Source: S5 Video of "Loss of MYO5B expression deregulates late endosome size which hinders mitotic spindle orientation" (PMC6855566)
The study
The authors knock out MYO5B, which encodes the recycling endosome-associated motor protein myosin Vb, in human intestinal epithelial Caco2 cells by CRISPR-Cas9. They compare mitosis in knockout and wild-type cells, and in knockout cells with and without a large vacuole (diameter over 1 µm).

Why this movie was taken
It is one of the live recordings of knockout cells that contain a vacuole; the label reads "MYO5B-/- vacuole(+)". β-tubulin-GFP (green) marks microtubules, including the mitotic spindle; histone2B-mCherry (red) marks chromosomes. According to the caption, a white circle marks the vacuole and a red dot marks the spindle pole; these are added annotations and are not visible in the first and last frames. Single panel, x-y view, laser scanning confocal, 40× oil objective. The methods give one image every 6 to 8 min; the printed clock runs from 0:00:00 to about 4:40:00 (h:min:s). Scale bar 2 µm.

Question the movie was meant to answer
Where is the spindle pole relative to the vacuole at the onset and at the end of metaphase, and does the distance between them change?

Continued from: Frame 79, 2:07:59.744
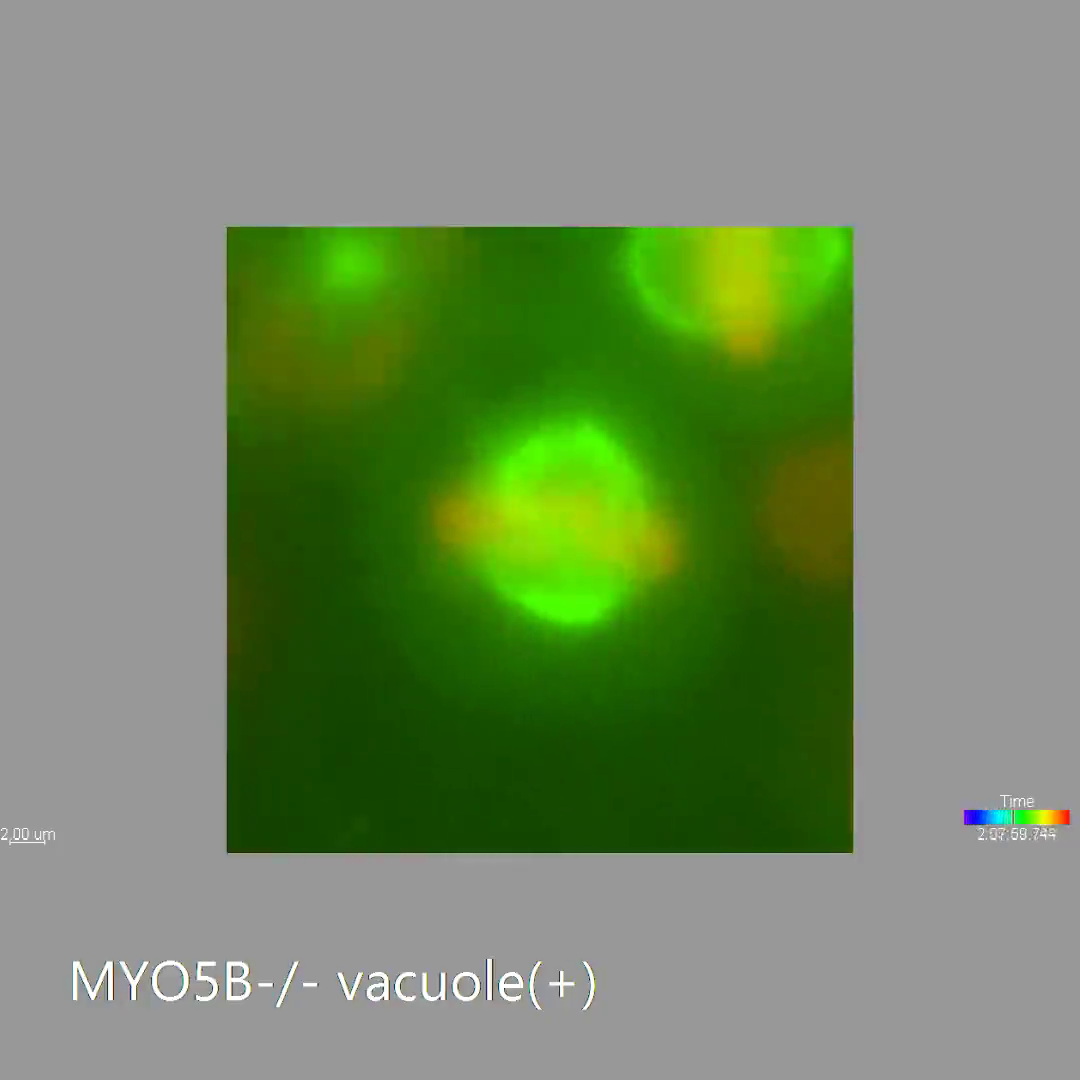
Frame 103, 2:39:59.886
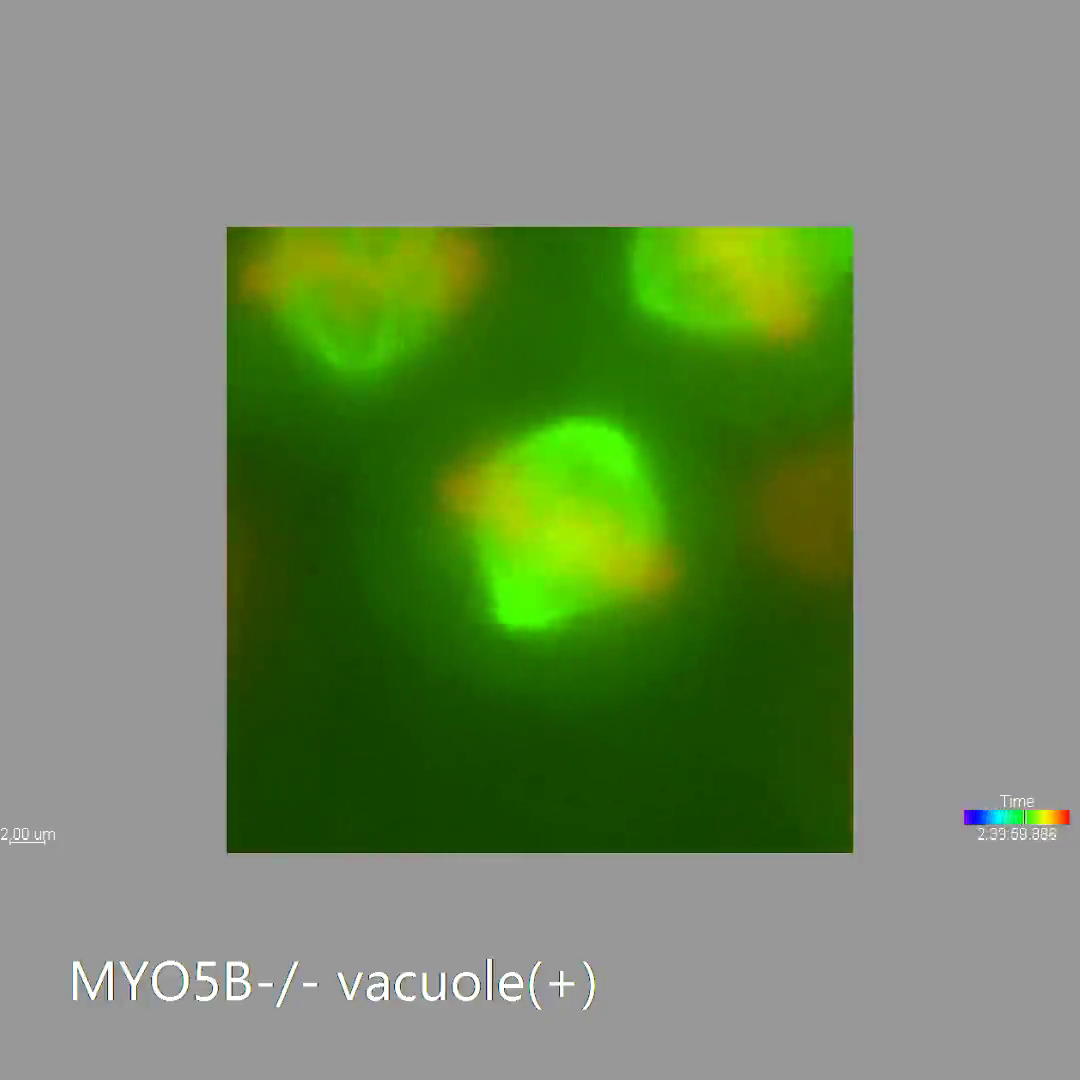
The cell remains in metaphase, about 88 minutes after its plate first appeared, while the spindle keeps turning. The histone2B-mCherry plate and β-tubulin-GFP poles turn together by roughly 15–20°, mostly between 2:08 and 2:24. The sense is the same as the turn early in metaphase, so the plate now lies about 50° from where it formed. This is net rotation rather than rocking, and it carries the vacuole-side pole sideways. Uneven cortical dynein pulling on astral microtubules could produce this torque. The bright neighbour's plate turns in the opposite sense, arguing against rotation of the whole field.

The poles sharpen and the spindle lengthens from about 12 µm at 2:08 to 14 µm at 2:32, then grows blunter and shortens to about 13 µm by 2:40. The plate stays single, so this is not anaphase; levelling or changing tension could explain it. The checkpoint probably remains active, but the neighbour's long metaphase means the vacuole need not be the cause. The vacuole's tubulin-poor patch loses its outline after about 2:08, so its distance from the pole cannot be measured here.

The other neighbour's tubulin focus is replaced by a half-spindle beneath a chromosome band by 2:24, supporting its identification as a maturing centrosome.

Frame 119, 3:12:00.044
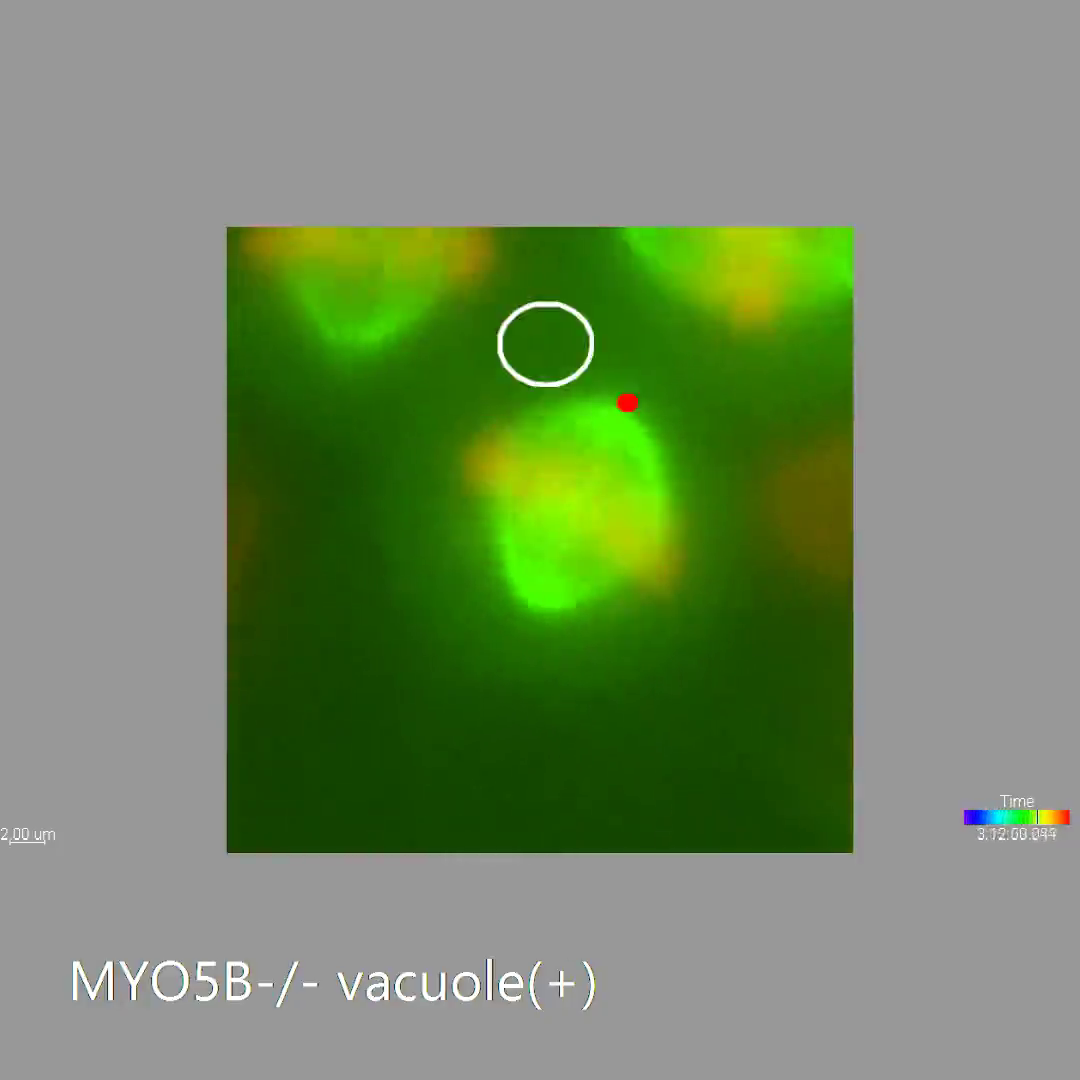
The cell is still in metaphase, about two hours after its plate appeared, and the spindle pole is no longer beside the vacuole. The authors' marks now put the vacuole-side pole roughly 5.5 µm from the vacuole's centre and 3 µm from its border, whereas between 1:20 and 1:36 they put it at the border. No distinct tubulin-poor patch can be seen under the new circle, so the late vacuole position rests on the authors' mark. From the spot where the patch was last traced near 2:08, the pole would be about 7 µm away. Either way, a fixed tether is unlikely.

Rotation explains most of the separation: the histone2B-mCherry plate turned about 13° further by 3:04 in the same sense as before, then swung about 10° back by 3:12. It now lies some 55° from where it formed, so the pole has swept past the vacuole and on to one side. Fluctuating cortical dynein pull could do this. β-tubulin-GFP poles became blunter, perhaps through tilt or defocus, which adds uncertainty to the pole's position.

The plate stays single, so the checkpoint probably remains active. The bright neighbour's plate also turned without separating, so prolonged metaphase is not unique to this cell.

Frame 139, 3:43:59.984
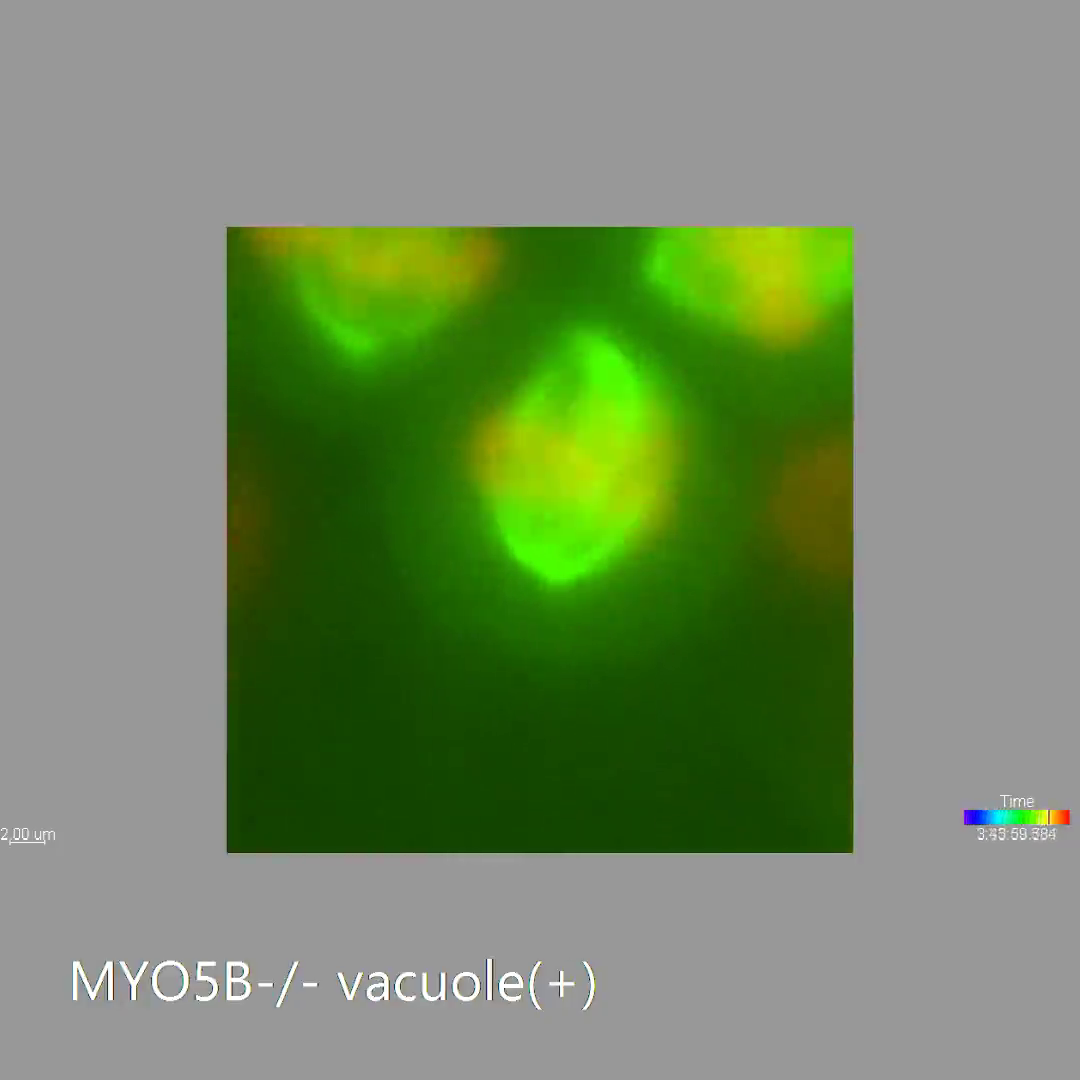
The cell swings its spindle back and stretches it toward the vacuole side, about two and a half hours after the plate formed. From 3:12 to 3:28 the β-tubulin-GFP spindle turns about 10° further at nearly constant length, near 13 µm, its poles blunt and the vacuole-side pole still roughly 6 µm from the marked vacuole's centre. Both poles then sharpen, and by 3:44 the plate has turned back roughly 30° and the spindle is about 14 µm long, its midpoint 2–3 µm nearer the vacuole side. The distant nucleus stays put, so stage drift is unlikely; renewed cortical dynein pull, probably with levelling, could explain it.

The vacuole is no longer marked after 3:28, and the authors' pole mark stays in place at 3:36 although the tubulin pole has moved past it. If the vacuole has not moved, the pole comes within about 4 µm of its centre at 3:36 and 3 µm, near its border, at 3:44, so their separation fluctuates.

The histone2B-mCherry band broadens by 3:44, but two chromatid sets are not resolved. With spindle elongation this may be the start of anaphase, yet a tilted or loosening plate would look similar.

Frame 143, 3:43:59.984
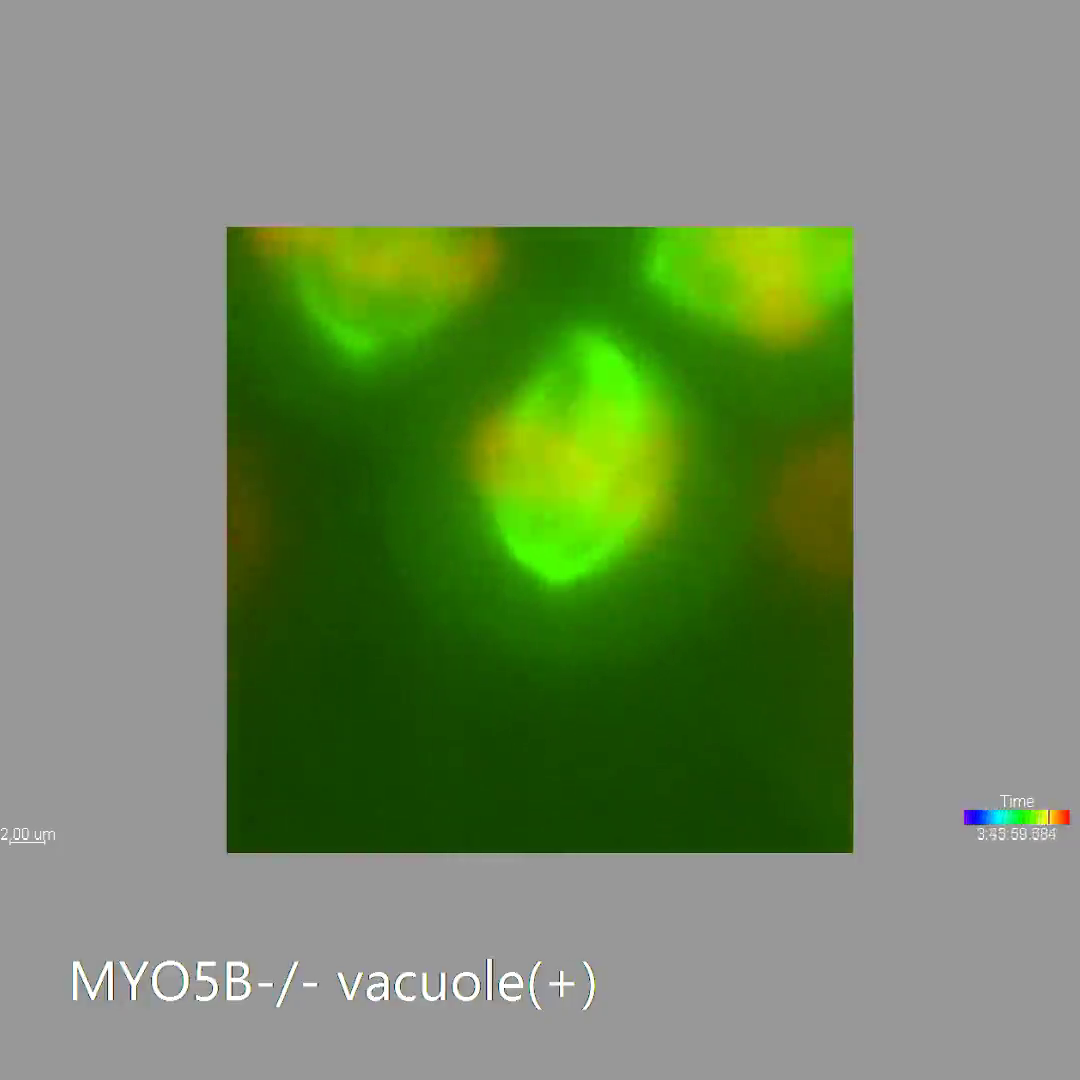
The cell shows no new biology here: the clock stays at 3:43:59.984, so this is the same recorded time point held on screen, not a pause in the spindle. The β-tubulin-GFP poles, the broadened histone2B-mCherry band and the neighbouring mitotic cells are all unchanged.

Anaphase onset therefore remains undecided. If the checkpoint has been satisfied and separase has cut cohesin, the next 8-minute step should show two chromatid sets moving apart; if the band narrows back to a single plate, tilt or loosening becomes the better reading. The unmarked vacuole still cannot be outlined, so this view adds no new pole-to-vacuole distance.

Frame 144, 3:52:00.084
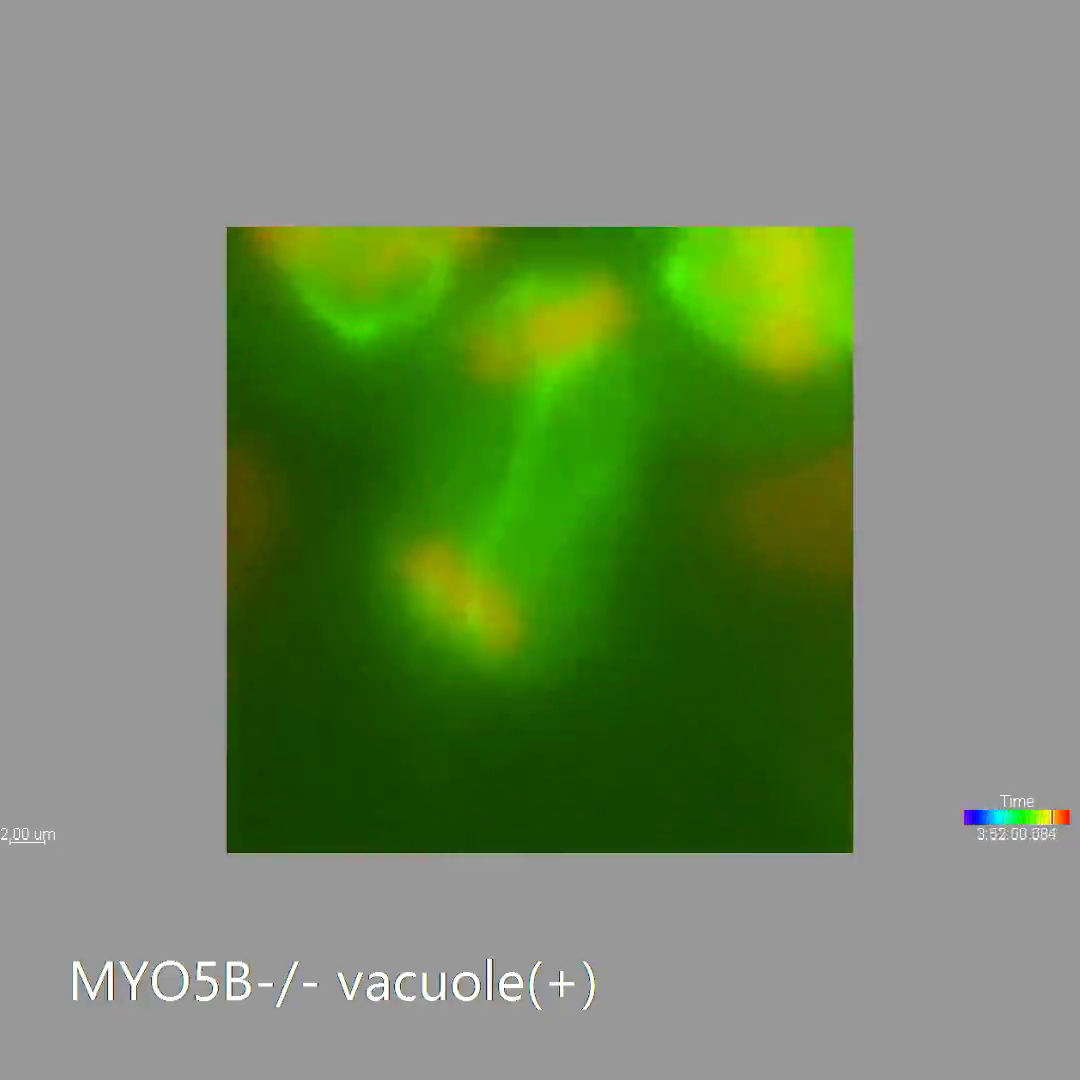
The cell has entered anaphase and is already in its late stages: histone2B-mCherry now forms two compact sets about 16 µm apart. The checkpoint has therefore been satisfied, allowing APC/C-Cdc20 to trigger cohesin cleavage. Metaphase lasted roughly 2.5 hours after the plate appeared, but separation fit within one 8-minute step. The broadened band at 3:44 may have been its onset.

Each chromatid set lies close to its spindle end, with only a short tubulin cap beyond it, consistent with kinetochore-fibre shortening (anaphase A). The whole spindle is also longer, consistent with midzone sliding and cortical pulling (anaphase B). β-tubulin-GFP now fills the zone between the sets, including a straight bundle, probably central-spindle microtubules. The sets splay apart unevenly, perhaps because the spindle bends. No chromatin bridge is resolved and no cleavage furrow is clear.

Both mitotic neighbours keep undivided chromosome bands, so this transition is cell-specific. The vacuole remains unmarked, leaving the pole's distance at metaphase end uncertain.

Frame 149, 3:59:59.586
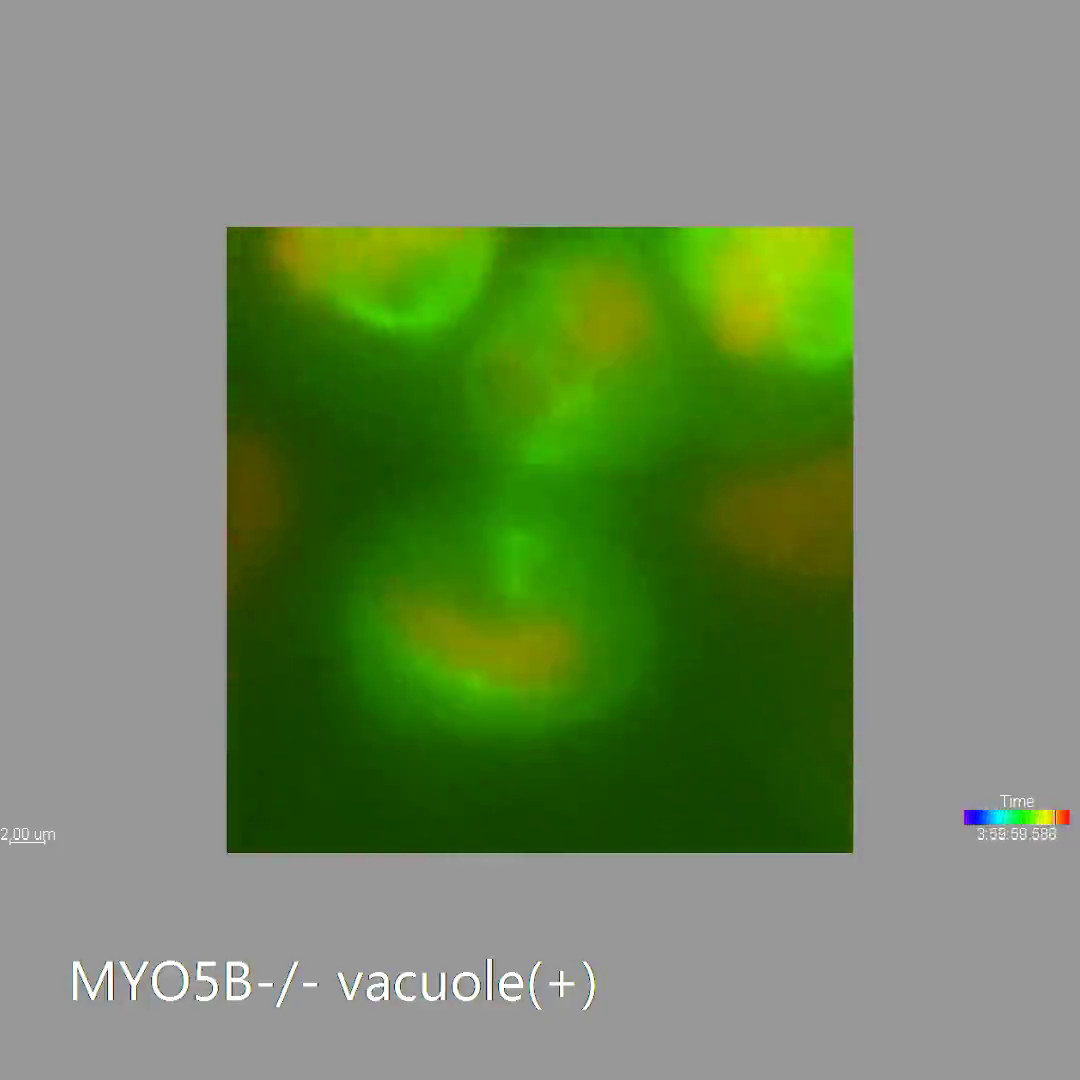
The cell has moved into telophase and cytokinesis: a narrow waist now separates two rounded, tubulin-filled daughters where no clear furrow was visible 8 minutes earlier. In other animal cells, the central spindle recruits Ect2 through centralspindlin, activating RhoA so that an actomyosin ring constricts the equator. That ring is unlabelled here, but the broad β-tubulin-GFP zone has become two bundles converging on the waist, probably the flanks of a forming midbody. The dim gap between them could be dense midbody material or bundle out of focus, so it is not evidence of abscission.

The chromatid sets are only slightly farther apart, so most separation was finished by 3:52. Histone2B-mCherry is dimmer and broader, curved in one daughter and in two unequal patches in the other. Early decondensation or defocus could explain this; missegregation cannot be inferred.

Both neighbours still show undivided chromosome bands. The vacuole cannot be outlined, so which daughter inherits it is unknown.

